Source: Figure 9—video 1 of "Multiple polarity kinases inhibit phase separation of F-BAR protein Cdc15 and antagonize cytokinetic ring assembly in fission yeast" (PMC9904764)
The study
The authors work with the fission yeast Schizosaccharomyces pombe and ask how phosphorylation by several cell polarity kinases (Pom1, Kin1, Shk1, Pck1) affects Cdc15, a membrane-binding F-BAR protein of the cytokinetic ring. They combine biochemistry, simulations and live imaging.

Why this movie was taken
To follow fluorescent Cdc15 puncta in living cells. The strain is mNG-cdc15-31A, in which 31 phosphorylation sites are replaced by alanine and the protein carries an N-terminal mNeonGreen tag. The text places these puncta at the cortex of interphase cells. This is a single-panel, very small crop (64 by 64 pixels), in greyscale that appears inverted, so that darker probably means more mNG-Cdc15. No cell outline is labelled. The file has 17 frames, of which only about 4 are distinct. No clock or scale bar is visible in the frames supplied, and the frame interval for this movie is not stated.

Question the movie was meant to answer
How do individual mNG-Cdc15 puncta behave over time, in number, shape, size and position?

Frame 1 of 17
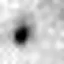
Cdc15 is a scaffold of the fission yeast cytokinetic ring: its F-BAR domain oligomerises on the plasma membrane, a long disordered region carries most of its phosphorylation sites, and its SH3 domain recruits partner proteins. From earlier work, interphase Cdc15 is heavily phosphorylated, which weakens its self-assembly and membrane binding; dephosphorylation in mitosis lets it gather at the division site. Polarity kinases such as Pom1 are thought to help keep it off the cortex elsewhere. The 31A mutant cannot be phosphorylated at 31 of these sites, so the movie tests how Cdc15 assemblies behave when that brake is largely removed.

At this moment mNG-Cdc15-31A is concentrated in one compact, oval punctum, about 1.4 times as long as wide and far denser than the weak, uneven signal around it. Many molecules have therefore probably clustered at one patch of cortex. A fainter shoulder adjoins the punctum along one flank and end, which could be a smaller neighbouring cluster, loosely associated protein, or out-of-focus signal. The elongation matters, because a fluid droplet at rest would be round: this body could be a droplet being deformed, two unresolved clusters lying together, or a static F-BAR lattice. Merging, splitting or relaxation of shape in later frames would help separate these.

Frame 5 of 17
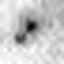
The mNG-Cdc15-31A assembly has reorganised from one punctum into two unequal ones. A weaker cluster remains close to the original site, while a larger, denser one now sits just beside it, where the faint shoulder was. They are not yet cleanly apart: the signal dips only part way between them, and the weaker cluster has a lobe facing its neighbour, so the pair forms a dumbbell. The simplest reading is fission caught late, with somewhat more of the protein going to the larger piece; a thin neck may still join them, although two blurred puncta this close would also overlap. Fission would suit a fluid, condensate-like cluster held by weak, reversible contacts better than a rigid F-BAR lattice, although a lattice could also break.

The start of the separation was not captured, so other routes remain open. The shoulder may have been a small neighbouring cluster that grew by recruiting Cdc15 from the cytoplasm or from the original punctum, or two unresolved puncta may have moved apart. The pair's combined signal is roughly that of the original, too loosely measured to decide. A focus shift could also have dimmed the original cluster. Whichever applies, Cdc15-31A is not locked into one fixed cortical patch.

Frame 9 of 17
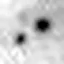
The two mNG-Cdc15-31A clusters have moved farther apart, their separation growing by about two thirds, and now look like independent assemblies, with only background-level signal between them. The smaller one has barely moved, while the larger has shifted away from it, so the clusters are not held in one rigid lattice. If this is the same larger cluster, it has gone from angular to nearly round, as a fluid condensate would when surface tension smooths it after a split or merger, although blur and display saturation also favour a round outline.

Both clusters look denser, but not in the same way. The larger is also broader, and its total signal is up by roughly a quarter to a half or more; division alone cannot add protein, so if the gain is real it has probably recruited Cdc15 from the cytoplasm or nearby membrane. It may also have absorbed the faint spot that lay on its far side, now no longer distinct, but no contact was captured. The smaller cluster has a denser core and a tighter outline with almost unchanged total signal, so it has either compacted or come back into focus, and there is no need to suppose that it recruited protein.

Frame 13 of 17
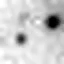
The two mNG-Cdc15-31A clusters continue to separate, and almost all the movement is in the larger one. The smaller stays put, which rules out drift of the whole cell and suggests the clusters are held to the cortex differently. The larger has moved away at each step so far, this time by nearly the same distance as before. Directed transport or local cortical flow could do this, but so could chance diffusion over so few time points. Simple diffusion would usually favour the smaller body, so the smaller cluster may be more firmly anchored.

Both remain compact. The smaller has relaxed from a slanted oval to nearly round, which suits fluid contents, though blur could also round it. Its core is slightly less dense, while the larger is slightly broader. Protein may be leaving one and joining the other, as when large condensates grow at the expense of small ones, but the smaller cluster's total signal falls little if at all, so a small focus change explains the dimming as well. Bleaching alone is less likely, because the larger cluster shows no sign of fading. Neither disperses, so the assemblies can move without falling apart.

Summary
Cdc15 binds the plasma membrane through its F-BAR domain and self-assembles. From earlier work, interphase phosphorylation restrains both activities. In 31A, 31 phosphosites cannot be used, and mNG-Cdc15-31A forms dense clusters, which the study places at the interphase cortex. The frame interval is unstated and the file holds only four images, each repeated, so there are four time points and no rates.

At frame 1, Cdc15-31A sits in one oval punctum. By frame 5 there are two: a weaker one near the original site and a larger, denser, angular one beside it, with signal still bridging them. Fission is the simplest reading, though its start was not captured and blur could make the bridge. By frame 9 they are clearly apart; the larger is rounder and has gained signal, while the smaller is tighter with about the same total. By frame 13 the larger has moved farther while the smaller has stayed in place, rounder and with a slightly dimmer core. Neither disperses, so Cdc15-31A assemblies can reorganise and move while remaining condensed. This suits fluid, condensate-like clusters but does not prove them fluid.

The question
The movie answers it partly. Number goes from one resolved punctum (frame 1) to two (frames 5, 9 and 13), most simply by splitting. Shape changes from oval or angular toward round (frames 5 to 13). The larger punctum grows clearly from frame 5 to 9 and slightly more by 13, while the smaller one's core density rises and then falls with little change in its total. In position, one punctum travels away in three similar steps and the other hardly moves.

The start of the split is missing, and two unresolved puncta moving apart, new recruitment or focus changes could mimic parts of this. The study's companion movie of the same strain shows the reverse, two puncta approaching and merging into one, so separation is not the only thing these clusters do. Without wild-type or phosphomimetic Cdc15 beside it, one example cannot show how common the behaviour is or that lost phosphorylation causes it.

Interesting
1. The larger cluster moves in similar-sized steps in roughly one direction, assuming it is the same cluster throughout. This could mean transport on actin cables or cortical flow. Confidence is low to moderate, because so few steps could be chance. Faster tracking with labelled actin, with and without latrunculin A, would test it.

2. The larger cluster gains Cdc15-31A signal after separating while the smaller does not, so growth may favour the larger, by recruitment or by exchange between them. Whether the pair ever holds more than the original is unresolved. Confidence is low, because of display saturation and focus; in the companion movie the measured signal falls by about 40% after the merger, so totals in these crops are not reliable. Calibrated z-stacks of summed intensity, plus FRAP or photoconversion of one cluster, would measure recruitment and exchange.

3. The smaller cluster stays put while its neighbour moves, and a faint patch persists nearby (frames 9 and 13). Some sites may anchor Cdc15, perhaps through membrane or partner proteins such as those bound by its SH3 domain. Confidence is moderate for the difference in mobility and low for anchoring. Two-colour imaging with candidate partners or eisosome markers, and tracking in SH3-deleted 31A, would test it.

